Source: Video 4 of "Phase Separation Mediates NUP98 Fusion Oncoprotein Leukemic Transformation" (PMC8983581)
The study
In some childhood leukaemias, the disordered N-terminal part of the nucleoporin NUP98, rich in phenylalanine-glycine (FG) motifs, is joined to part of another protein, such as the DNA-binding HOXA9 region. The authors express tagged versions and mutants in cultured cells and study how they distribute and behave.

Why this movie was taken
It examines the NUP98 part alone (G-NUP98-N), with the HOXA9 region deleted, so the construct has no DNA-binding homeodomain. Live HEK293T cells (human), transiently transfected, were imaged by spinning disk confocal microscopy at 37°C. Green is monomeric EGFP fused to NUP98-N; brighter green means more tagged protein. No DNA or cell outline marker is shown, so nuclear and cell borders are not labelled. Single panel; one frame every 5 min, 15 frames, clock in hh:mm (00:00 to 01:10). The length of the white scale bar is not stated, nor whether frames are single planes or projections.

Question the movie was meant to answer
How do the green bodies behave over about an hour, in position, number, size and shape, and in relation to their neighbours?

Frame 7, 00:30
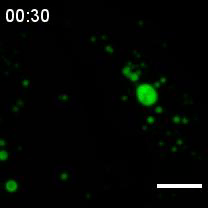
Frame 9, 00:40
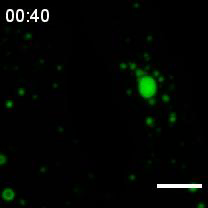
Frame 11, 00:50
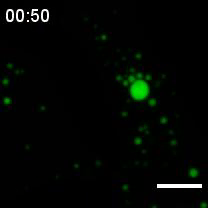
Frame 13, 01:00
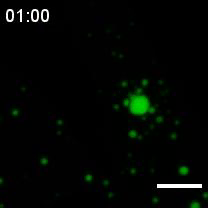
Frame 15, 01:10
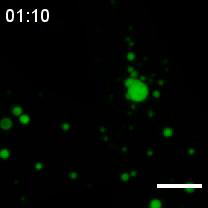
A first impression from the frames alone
Small bodies crowd a fluid droplet for about 40 minutes with no clear merger. Seen: the large droplet formed by fusion and rounded within minutes, yet small neighbours touch or nearly touch it, bunch, separate and rearrange. They stay distinct until at least 01:00, and the droplet does not visibly grow. Known: liquids of the same composition in real contact should fuse, and a size mismatch alone does not prevent this. Inference: the small bodies may have a surface coat, membrane or RNA shell, a different composition, or a more solid state. They may instead lie at another depth.

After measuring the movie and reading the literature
Small bodies crowd a large droplet without visible merging
In one movie of one cell field, after three large droplets of a tagged nuclear-pore protein fuse into one, a changing group of much smaller bodies sits around it for about 40 minutes, but with one frame every five minutes and no depth information the movie cannot show that the same bodies stay, touch it or resist merging.

First, what could not be tested: true contact in depth, the dwell time of single bodies and their composition. Each is needed before anyone can say that small bodies resist merging. The evidence is one droplet in one movie.

NUP98's FG-rich part condenses into droplets, and the source paper uses this movie to show that they fuse. The first reader noticed small bodies around the fused droplet that seem not to merge.

The crowd is real. Peaks are denser beside the droplet than farther out in 10 of 10 frames after fusion, and 5-9 sit within 10.5-30 px. It was already raised in frames 4-5, so fusion did not clearly cause it. The radius stays at 9.54±0.19 px through frame 13.

None of this shows resistance to fusion. Identity is nearly lost between five-minute frames: matching adjacent frames is barely better than matching frames twenty or more minutes apart. The no-growth test is blind: roughly 7-20 small bodies would have to merge before growth stood out. Contact is unresolved, though 7 of 26 neighbours in frames 7-13 lie within about 0.1 µm of the edge in projection, which speaks against dismissing all of them as near-misses. And a pause is not special: both large mergers here were preceded by at least one frame of close apposition.

The other movies, all of other constructs, caution both ways. In Video 3, a projection, one small droplet crosses a large one and emerges unmerged; another may have merged; a touching pair waits about 100 s before fusing. In Video 2 a small droplet merges within seconds, but that pair is less unequal.

In the last two frames the droplet bulges at upper left and its radius rises to 10.6-10.8 px while its plateau dims: merging, overlap or focus change.

I judge a changing crowd with unresolved or rare contacts most likely (about 60%), a real barrier about 25%, a difference in kind about 10%. The barrier has indirect support: FRAP leaves about a third unrecovered, and in vitro NUP98-N forms clustered particles.

The paper says the puncta 'readily fuse', and its figure stops at 25 minutes, so the crowding is in its movie but undescribed in what I read. The nearest work I opened, simulations of droplets that never coalesce, already covers the general idea; surface stabilisers are known too. What is left is an untested example. Fast z-stacks with tracking would decide it.

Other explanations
A. Real barrier to starting fusion (surface layer, membrane, bound RNA or receptors, gel-like skin), about 25%. For: 7 of 26 close neighbours; large droplets also wait; FRAP mobile fraction 0.67±0.15, so about a third is not recovered in 15 s; in vitro NUP98-N forms clustered, branched particles rather than large round drops (S2C); in Video 3 a touching pair waits about 100 s before merging. Against: 2 of 2 large mergers complete in this field and round up; no marker; possible merging at 01:05-01:10.
B. Small bodies differ in kind (composition, or another compartment across the nuclear envelope), about 10%. For: they are dimmer, though blur alone dims bodies this small. The late average shows dim diffuse signal around the droplet beside a dark, nearly spot-free zone, which might place both in cytoplasm (inference, no DNA marker).
C. Processing or display artefact, under 5%: bodies are distinct and move in every frame.
D. Size mismatch alone prevents fusion: disfavoured by 1 event in a related construct. In Video 2 a small droplet stays two-peaked for about 5 s, then merges; aspect ratio falls from 1.76 to about 1.1 by about 9 s (paper Fig. 2D). That pair is much less unequal than those here, so it is only indirect.

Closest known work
NEAREST OPENED: PMC11788481 (passages): simulations of multidroplet states that do not coalesce because sticker bonds exchange slowly. Same: condensates that stay separate. Different: simulation, not NUP98 in cells. Left as new: only an undescribed example beside one NUP98-N droplet, with cause and contact untested.
PMC8983581 (source, passages): same movie; reports fusion, not the neighbours.
PMC8758715 (opened; commentary on Folkmann et al., which was not opened): MEG-3 clusters on P granules act as Pickering agents preventing coarsening; same idea as the coat rival, other proteins.
PMC10308366 (passages): FG-Nup foci in C. elegans are condensates; overexpressed Nup98 makes many cytoplasmic foci; no matching neighbour result in passages read.
PMC8716781 (passages): cytoplasmic nucleoporin granules depend on FXR1, dynein and microtubules; relevant to clustering only.
PMC4283134 (passages): Nup98 FG domains phase-separate and form foci in cells; no matching result in passages read.
PMC8613291, PMC8316449, PMC8924231 (not opened, abstract openings only): chromatin-slowed nucleolar coalescence; surfactant clients; ageing versus coalescence.

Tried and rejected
Following individual small bodies in the droplet's frame, with and without rotation: adjacent frames match barely better than distant ones, so no dwell time is given. Droplet size and flux as a merger test: responds to the large mergers but too insensitive for small bodies. Valley depth as a contact test: the closest are compatible with 0-1 px in-plane gaps, which goes against a pure near-miss reading, but depth is unknown. Frame 14-15 growth as proof of merging: not accepted, the plateau dims at the same time. Crowding as a consequence of fusion: not supported, density was already raised in frames 4-5. Nuclear outline: only a dim spot-free zone. Literature searches gave no direct match.

